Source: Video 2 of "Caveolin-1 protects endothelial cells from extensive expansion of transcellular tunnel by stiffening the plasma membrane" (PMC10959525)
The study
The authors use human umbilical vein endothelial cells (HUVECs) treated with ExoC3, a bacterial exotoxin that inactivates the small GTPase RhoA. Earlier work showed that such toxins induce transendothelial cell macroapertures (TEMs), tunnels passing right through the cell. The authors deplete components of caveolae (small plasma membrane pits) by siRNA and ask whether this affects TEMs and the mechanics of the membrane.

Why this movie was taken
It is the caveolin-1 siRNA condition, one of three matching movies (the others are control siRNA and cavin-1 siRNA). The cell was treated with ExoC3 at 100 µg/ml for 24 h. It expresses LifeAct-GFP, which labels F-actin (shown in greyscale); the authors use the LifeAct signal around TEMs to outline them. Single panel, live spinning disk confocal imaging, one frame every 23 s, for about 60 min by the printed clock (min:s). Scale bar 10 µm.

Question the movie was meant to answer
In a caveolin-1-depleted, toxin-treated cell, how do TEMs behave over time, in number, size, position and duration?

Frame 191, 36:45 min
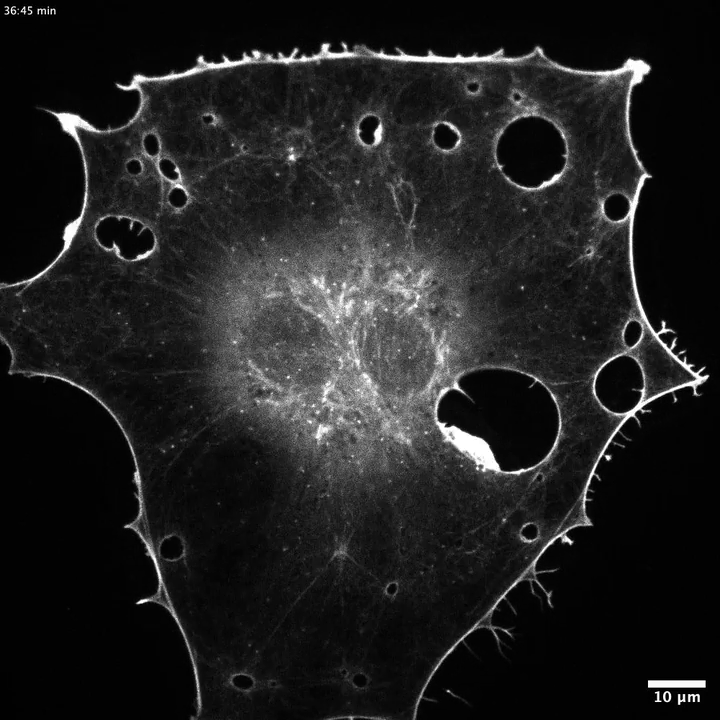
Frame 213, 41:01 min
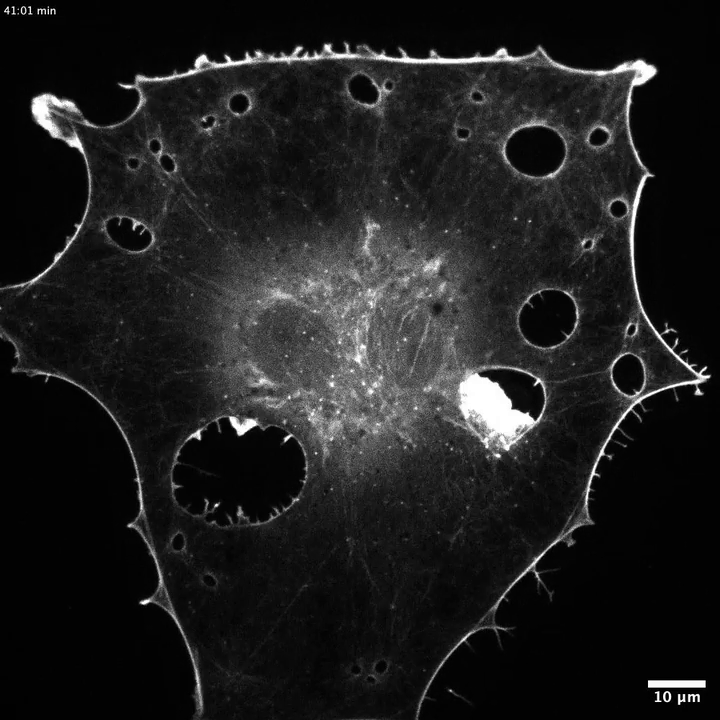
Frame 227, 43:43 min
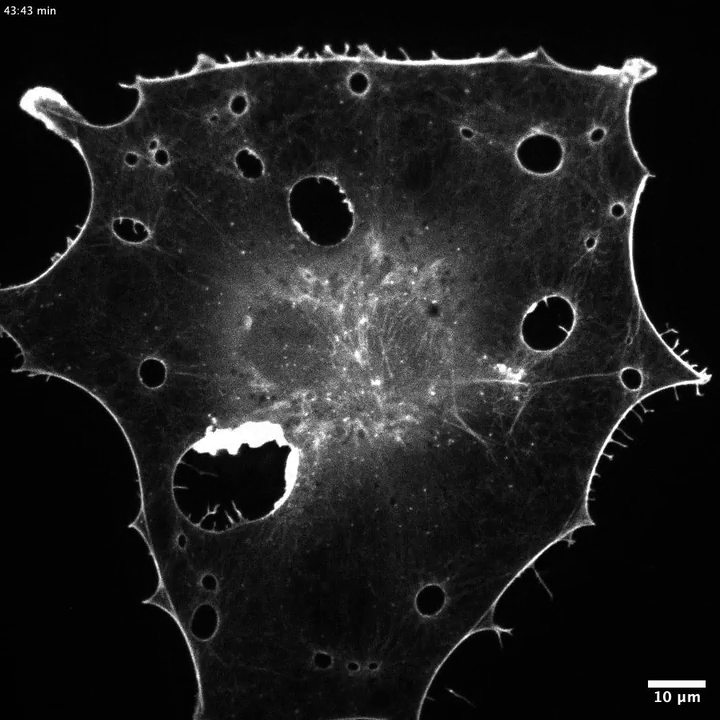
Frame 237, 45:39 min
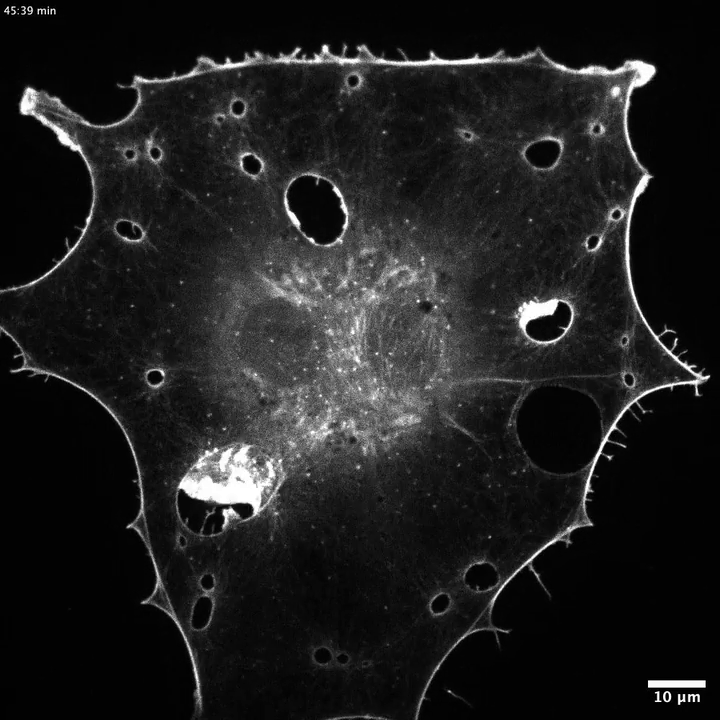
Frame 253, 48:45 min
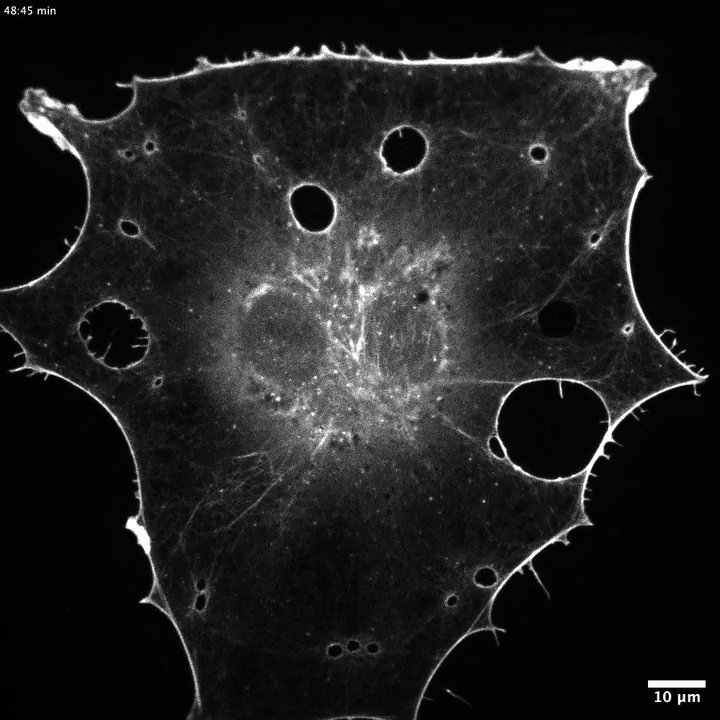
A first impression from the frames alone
Low-LifeAct patches precede several of the largest ruptures. Seen: the lamella carries about half the surrounding LifeAct at 33:17 before the 34:03 tunnel, about two thirds before 39:51, and less than half at 56:53 before 57:39. Inference: local cortex loss or thinning could predict where a tunnel nucleates and how far it spreads. The site that reopened at 48:45 was not low, so the rule is incomplete. LifeAct intensity mixes thickness and F-actin density.

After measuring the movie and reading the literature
Most cell tunnels open in dim actin spots
In three toxin-treated endothelial cells, 147 of 223 holes that opened right through the cell began where the actin marker was already dim compared with similar parts of the same cell, but most dim spots never opened and dimness did not reliably tell how big the hole became.

What cannot be tested comes first. These movies carry one actin label, LifeAct, and no volume or membrane marker, so a dim place may be thin, poor in actin, or both. There is one cell per condition and no toxin-free movie.

Endothelial cells whose RhoA is inactivated repeatedly open tunnels through their own body. The first reader saw dim lamella just before several large ones. That is correct: the three named sites carried 0.48, 0.60 and 0.36 of the surrounding signal, and the stated exception 1.02 (images).

It also generalises. Against sites in the same frame at similar distance from the cell edge and centre, 47 of 66 births in this movie fell in the dimmest quartile. The other movies agree: 25 of 38 with control siRNA and 75 of 119 with cavin-1 siRNA. Counting each place once leaves 27 of 37, 11 of 18 and 28 of 37. So the bias is not special to caveolin-1 loss. About 90 s before opening the dip is already micrometres wide, so it is not just a pinhole caught late.

Four results limit the reading. First, dim patches rarely open: 12 of 262 lasting patches at one cut-off, and at most 19% in any movie. Second, birth sites darken over about six minutes, but equally dim sites that stay closed darken just as much. This is ordinary patch turnover, not a specific run-up. Third, dimness does not reliably foretell final size, and small tunnels show the same dip as large ones. Fourth, absolute dimness predicts as well as local contrast. The reader's own refutation, equally low patches that usually do not rupture, is therefore met for prediction but not for the spatial bias.

Thickness or actin? Birth sites mainly lack the diffuse floor of the signal (0.77 vs 1.16 at matched sites), while filament-scale texture is not lower (0.33 vs 0.38); the floor is also lower than at equally dim sites that stay closed. I infer that thinning is the larger part, at about 55%. An unresolved fine mesh could look the same.

The source paper offers the mechanism: tunnels prefer the periphery where height is minimal, and nucleation needs the membranes to meet. Its figures show fixed-cell actin, whole-cell area and volume, and a cell-scale map of openings, but not the local signal before opening. The other opened papers treat tunnel rims and closure; key earlier papers were unavailable. What remains new is a counted, local, position-matched bias, a modest refinement of a known rule.

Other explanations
1. Cell-scale position only. For: absolute dimness predicts equally well (AUC 0.82 vs 0.81 in video 2; 0.81 vs 0.79; 0.85 vs 0.79), so local contrast may add little to knowing how dim a place is. Against: the contrast survives matching on edge and centre distance. About 0.15 as the sole cause.

2. Local F-actin cortex loss without thinning. For: patches look filament-poor by eye; STORM shows actin-free zones; texture is slightly lower in the cavin-1 movie. Against: no selective texture loss in video 2 or the control movie. About 0.3.

3. Tunnel already open but unresolved. For: a sharper centre dip at t-1 and a few late detections (about 4 of 53, 6 of 31, 5 of 55). Against: the dip at t-4 is micrometres wide. Under 0.1.

4. Bright rims or closure scars raising the surround. For: some early-lag ratios exceed 1 beside old scars. Against: rims are masked, medians are used and controls share the surroundings. About 0.1.

5. Focus, bleaching or display. Against: whole-cell brightness is flat and the effect is local. Under 0.03.

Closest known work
Nearest opened: PMC10959525 (source). Same: low height and loose actin are said to favour nucleation, with a peripheral bias. Left as new: within one cell, at matched position, births fall in transient micrometre-scale dim patches, with counts and the low success rate of such patches.

PMC5490010 (passages opened): ezrin and myosin cable at the rim, dewetting theory. The passages read concern the open tunnel, not the site beforehand.

PMC8185649 (passages opened): WAVE complex at closing tunnels in Y27632-treated HUVECs; opposite phase.

PMC4737874 (abstract only): RhoA and F-actin pores confining diapedesing neutrophils; about confinement, not pre-opening dimness.

Ng 2017, Maddugoda 2011, Tsai 2022 and Gonzalez-Rodriguez 2012 were not returned by the searches and not opened. Known through the source paper only: force-induced apposition nucleates pores (Ng), and the periphery can be 50 nm thin (Maddugoda).

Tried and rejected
Progressive dimming as a specific run-up: rejected; equally dim sites that stay closed show the same fall, as expected from patch turnover and regression to the mean.

Dimness predicts spread: not supported in video 2 or the cavin-1 movie. In the control movie dimmer sites had a larger first area (rho -0.41, p 0.01) but maximum area p 0.09, with one large birth.

Special to the largest ruptures: rejected (16 of 25 large; small births alike).

Selective loss of filament texture: not supported in 2 of 3 movies.

Low patches usually rupture: rejected (4-6% in video 2; 8-9% in control; 13-19% in cavin-1).

Flicker filters undercount births in the very dim lower lamella. A check gave no output; repeated at one-third resolution.

